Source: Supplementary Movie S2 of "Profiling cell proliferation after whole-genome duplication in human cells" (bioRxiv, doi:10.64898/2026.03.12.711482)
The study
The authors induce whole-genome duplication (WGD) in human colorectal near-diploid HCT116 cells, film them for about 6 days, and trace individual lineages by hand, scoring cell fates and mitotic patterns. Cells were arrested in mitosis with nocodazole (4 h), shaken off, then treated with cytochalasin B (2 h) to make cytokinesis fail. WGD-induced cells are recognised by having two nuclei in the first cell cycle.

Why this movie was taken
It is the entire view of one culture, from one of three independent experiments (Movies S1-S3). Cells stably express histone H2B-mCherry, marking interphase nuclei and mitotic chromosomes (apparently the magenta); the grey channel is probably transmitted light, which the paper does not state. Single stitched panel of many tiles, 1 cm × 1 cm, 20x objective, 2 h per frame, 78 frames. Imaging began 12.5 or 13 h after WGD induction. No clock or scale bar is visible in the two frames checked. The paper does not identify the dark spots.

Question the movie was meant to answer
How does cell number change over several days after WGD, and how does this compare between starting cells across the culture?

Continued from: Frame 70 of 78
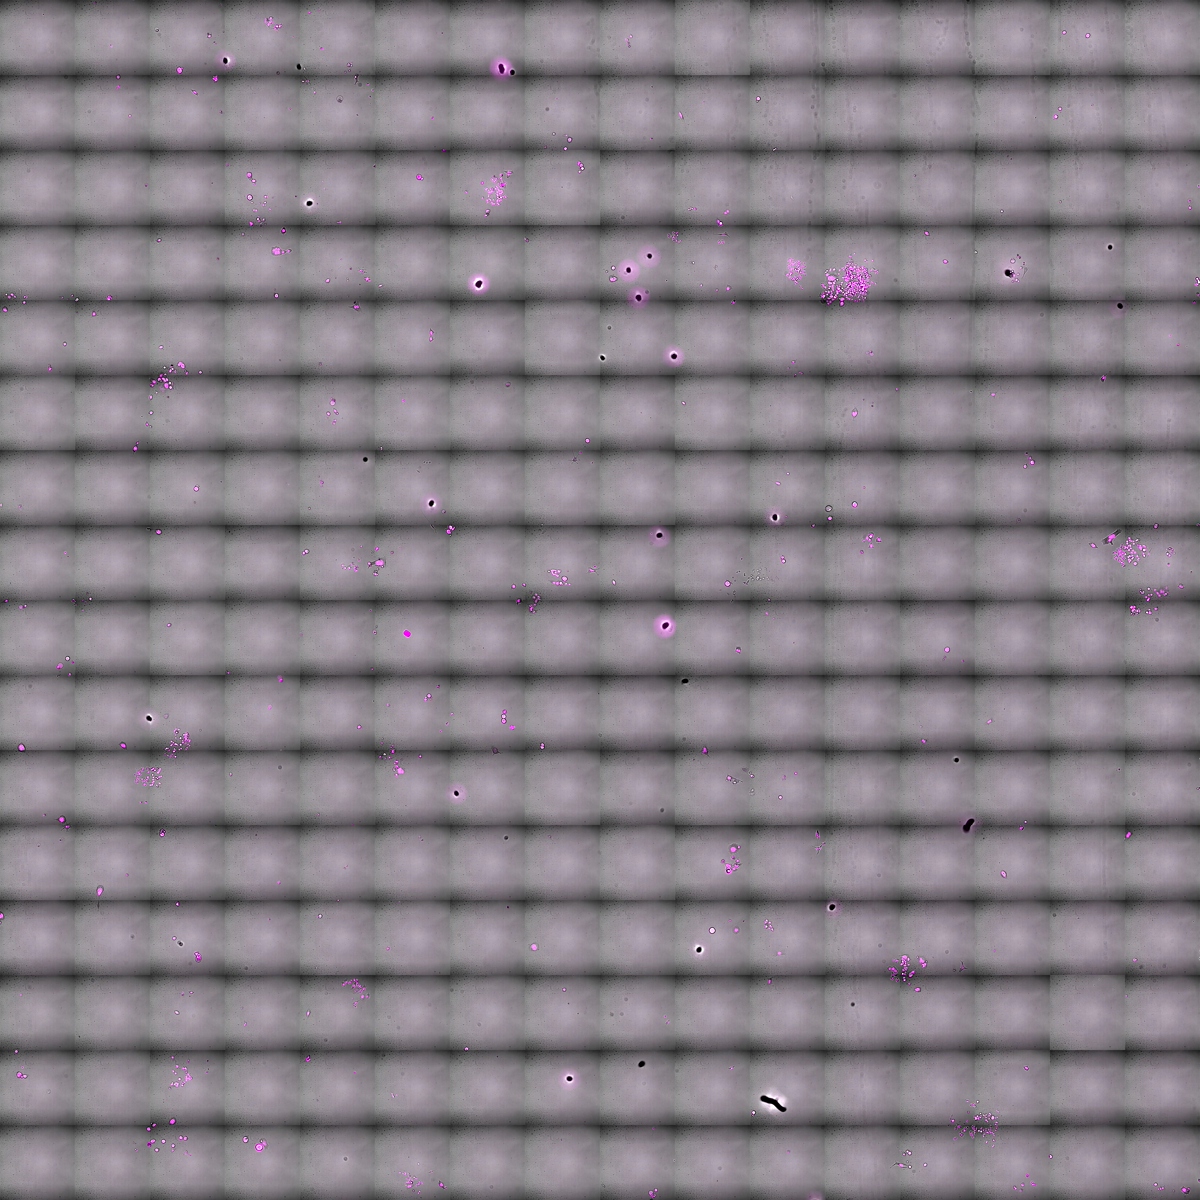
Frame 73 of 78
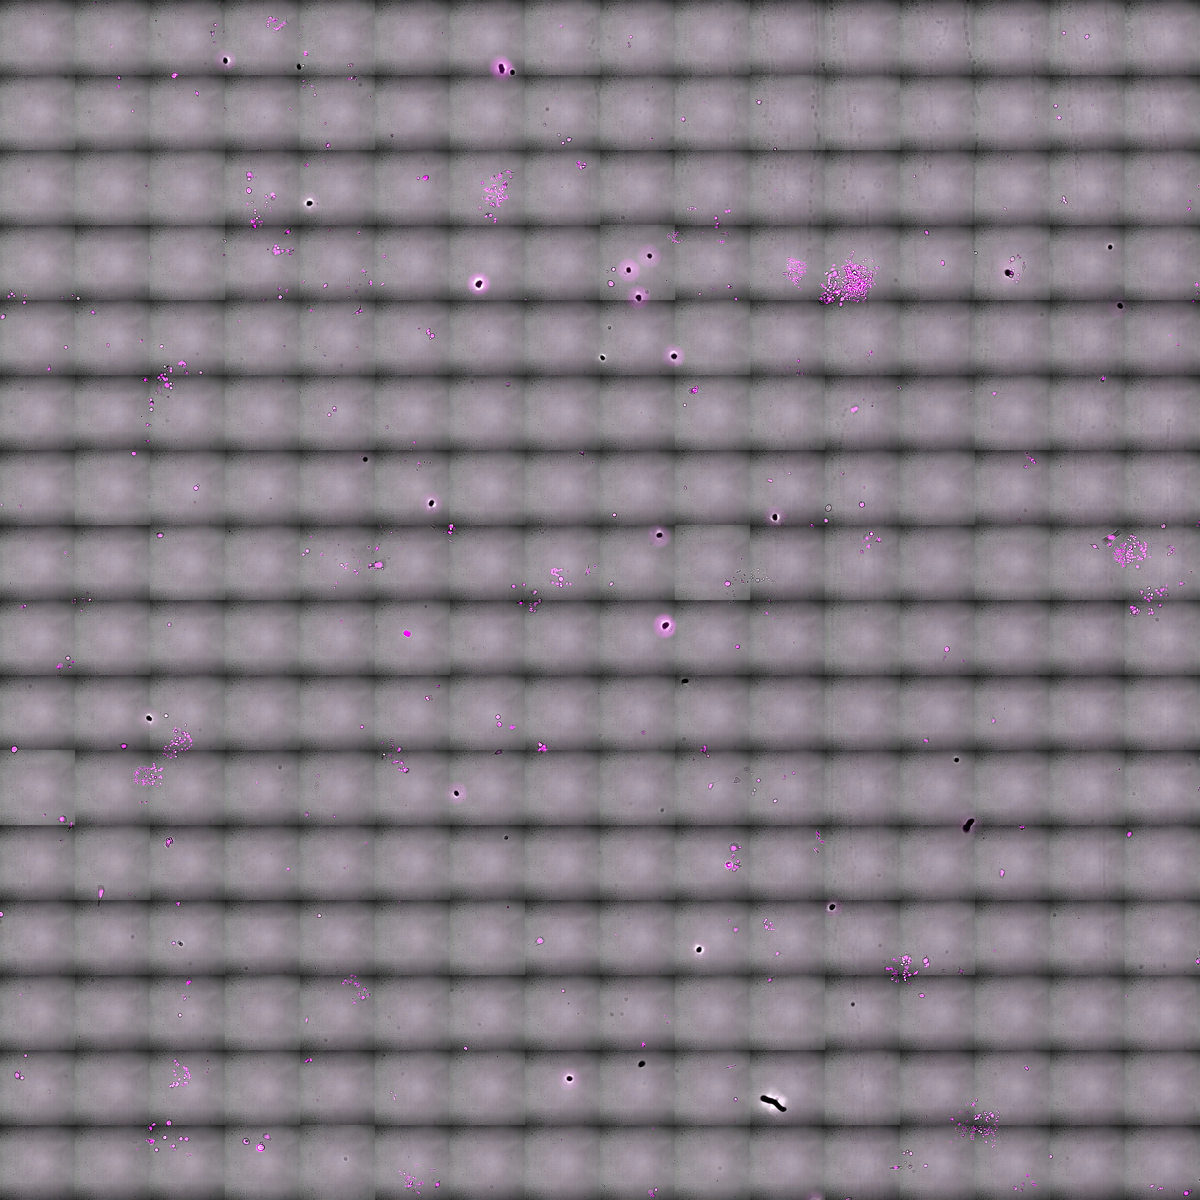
Colonies expand while a large solitary cell dies, over these 6 h to about 157 h after induction. The two neighbouring late-settled colonies gain about a quarter in H2B-mCherry area, one of them spreading into a ring-like outline, and the opened island about a fifth. The densest colony's small gain is within its scatter, perhaps because its nuclei now overlap.

The bright-rimmed round cell beside a dark body breaks into a ragged, lobed mass within 2 h and is gone 2 h after that, with no daughters. Rounding, fragmentation and loss in that order fit death, possibly during a failed mitosis of a highly polyploid cell, and argue against a completed division.

Just outside the second large colony, a large rounded cell gives way to several smaller bodies, through division, fragmentation or partial loss.

Where a small solitary body stood by a tile seam, a larger three-lobed mass appears about 2 h before the end and persists. Tripolar division on extra centrosomes could produce this, but so could a drifting clump; the sudden gain in size favours the clump, and three separating, persistent nuclei would favour division.

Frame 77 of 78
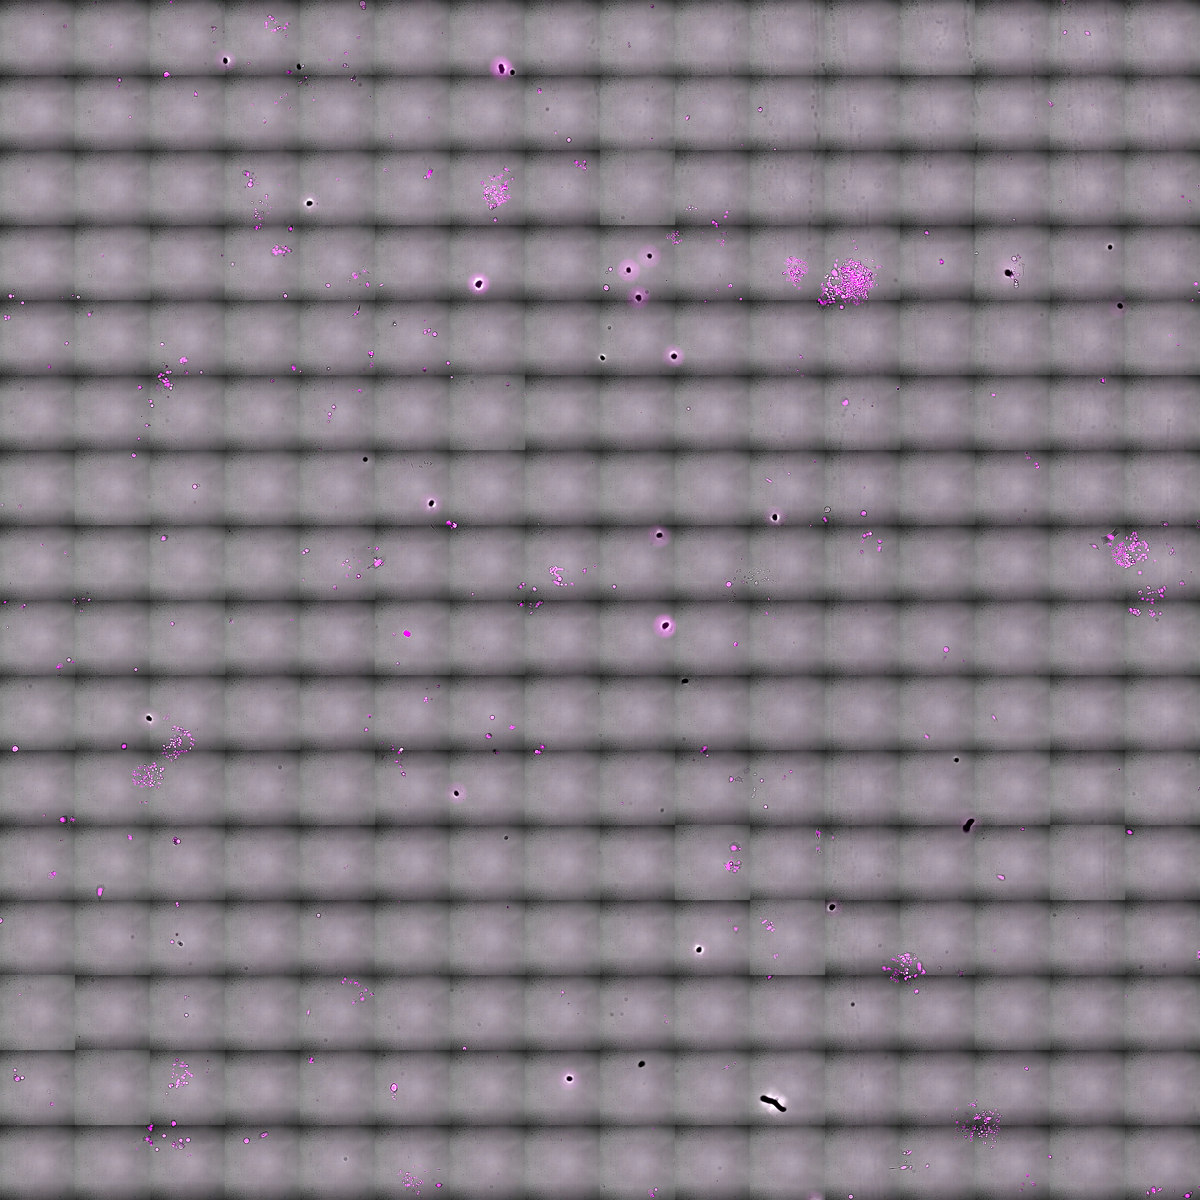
Most large colonies add cells over these 8 h, to about 165 h after induction, while small groups rearrange or thin. H2B-mCherry area rises by about 15 to 20% in the opened island, the second large colony and the two late-settled colonies, and by about 5% in the densest colony, which also shows pale rounded bodies. Rounding there fits mitosis, although some of those cells could be dying.

The densest colony also contains two kinds of cell: a tight sheet of small nuclei, and along one side larger, looser, rounder cells. More than one founder, or daughters with different ploidy, could explain this.

The three-lobed body at the seam persists for several hours, then leaves only smaller points. Three lasting daughters do not emerge, so fragmentation or a dispersing clump now looks likelier than successful tripolar division. At least two loose groups end with fewer distinct nuclei.

One solitary cell beside the opened island, elongated throughout, merely changes its long axis without dividing. Such lasting singles beside expanding families on open substrate show how unequal outcomes have become, though founder ploidy and p53 status remain unseen.

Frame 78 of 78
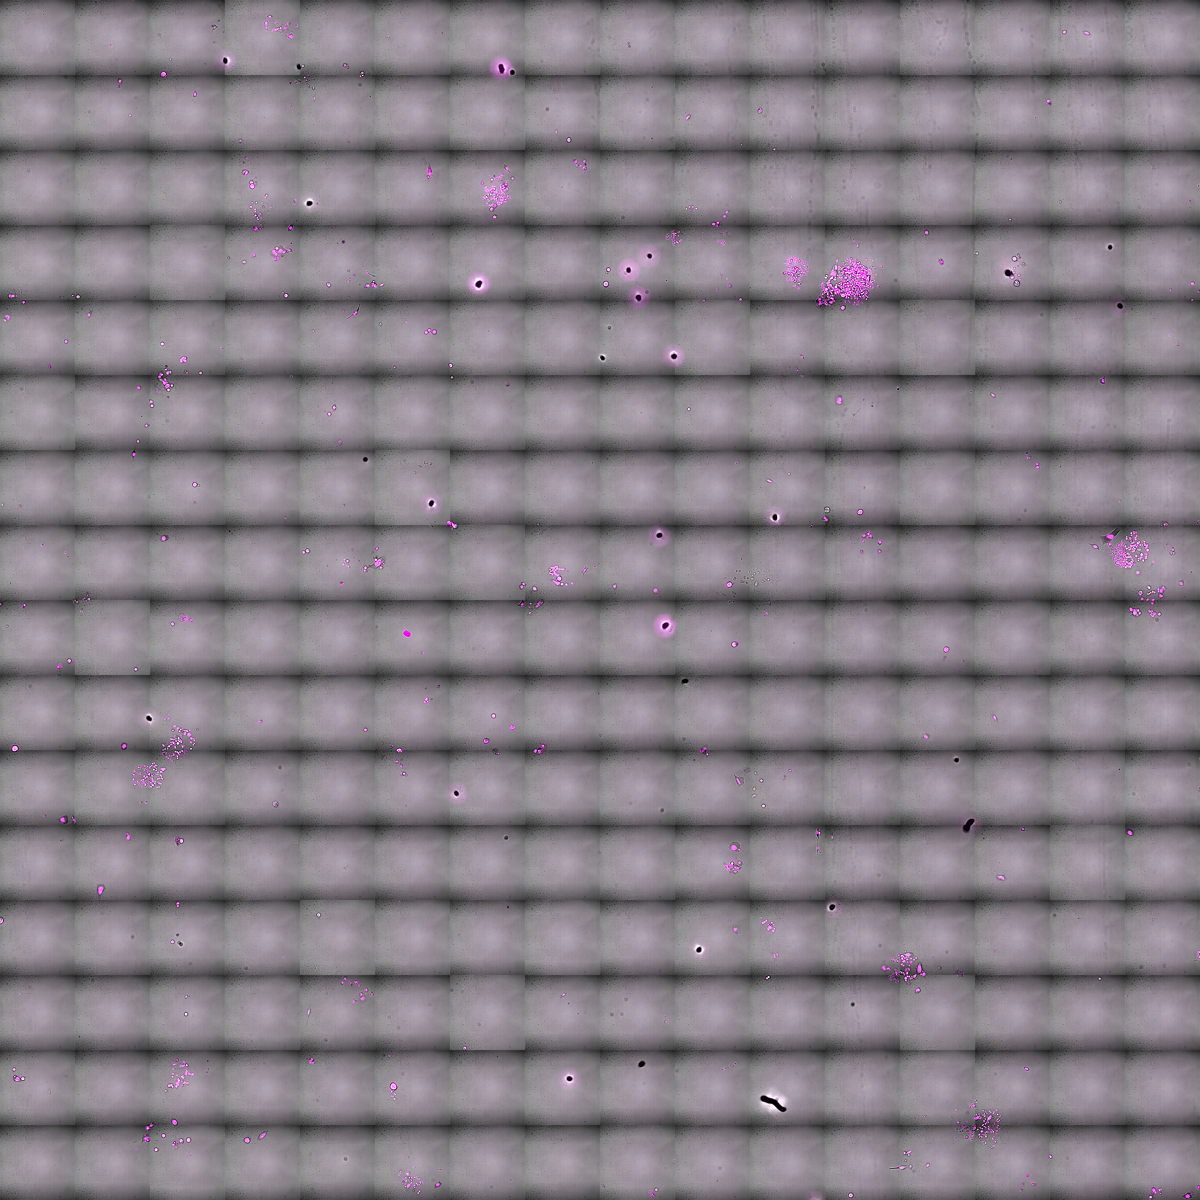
Two hours are too short for much net growth, so the families end the movie, about 167 h after induction, much as they stood. The densest colony's H2B-mCherry area changes only within its scatter, and the two neighbouring late-settled colonies keep their cells together, one still ring-like.

Loose cells change most. A small blistered clump appears beside a solitary round cell that stays intact, too abruptly for that cell to have produced it, so it probably drifted in. Other clumps seen 2 h before are gone. The elongated solitary cell beside the opened island persists undivided, as do several large-nucleus cells.

Over roughly six days, then, a few sites built large colonies, some of them seeded by cells that settled late, while many others still hold single cells or small groups, often with greatly enlarged nuclei, on open substrate. Crowding cannot readily explain that inequality. Arrest, DNA replication without division and loss of aneuploid daughters probably contribute, but ploidy and p53 are unseen, and the fastest colonies could include cells that escaped WGD.

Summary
Nocodazole and cytochalasin B were meant to leave each HCT116 founder with two nuclei, a doubled genome and, as known from other work, extra centrosomes. Such a cell can divide in two, scatter chromosomes on a multipolar spindle, arrest through p53, or die. At about 13 h after induction, H2B-mCherry showed sparse points on open substrate; unequal clusters stood by about 45 h. From then on three behaviours ran side by side. A few families divided steadily: the densest colony doubled its H2B-mCherry area in roughly 26-29 h early on and more slowly later, partly because its nuclei came to overlap, while two families that settled at about 61 h doubled about every 20 h to the end. Many solitary cells stayed undivided while their nuclei enlarged several-fold over days. Others were lost: some giant cells rounded, became mottled or fragmented and left the substrate without daughters, and drifting bodies seen at only one time point went from almost none to more than ten per frame. Spindles, ploidy and p53 were not resolvable.

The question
Partly. Distinguishable chromatin bodies rise from about 180 to about 500 over 154 h, an undercount once colonies pack, and H2B-mCherry area rises about fivefold. Seven colonies go from about 5% to about 32% of that area and supply roughly 40% of the gain. The rest lies outside them, in smaller families and in nuclei that enlarge, so total signal overstates proliferation. Frame 1 gives the sparse start, frames 7 and 17 the first groups, and frames 42, 53, 68 and 78 the widening inequality. Movies S1 and S3 show the same pattern, with total area up about 14-fold and 7-fold and many enlarged bodies. The movie does not yield reliable per-founder family sizes at this scale: neighbours merge, detached cells settle elsewhere, and binucleation cannot be checked. The largest colonies could include several founders or cells that escaped WGD.

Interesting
First, some of the fastest colonies did not start where a founder stood at the beginning. Two neighbouring colonies arise from pairs that appear on empty substrate between frames 23 and 25, and one beside the densest colony from a single nucleus that appears by frame 16. They then double about every 20 h without a visible pause, with small, fairly uniform nuclei. I am sure of the late arrival and the steady growth. They could be near-diploid escapees or tetraploid cells that cluster their centrosomes; I cannot tell. Tracing every arrival back, then karyotyping single colonies, would test it.

Second, many undivided cells build giant nuclei. One lone nucleus grows from frame 1 to frame 78 to about six times its first area. Steady growth rules out settled dead clumps for these cells, and endoreplication or repeated mitotic slippage is likely. In other work HCT116 cells made tetraploid arrest after a later aberrant mitosis (PMC8881269). EdU, p21 staining and p53 knockout would separate arrest with growth from re-replication. The one very bright body, which keeps constant size and jumps about before settling, is not among them.

Third, early success did not guarantee later success. One group with about a dozen nuclei by frame 17 gains few afterwards, its nuclei enlarge, and by frame 78 it has thinned. Early divisions followed by arrest and loss of aneuploid daughters would fit; dispersal could contribute. My confidence in the stall is high, in the cause low to moderate. A caspase reporter and imaging every few minutes, with spindle poles labelled, would link stalls and losses to preceding mitoses.

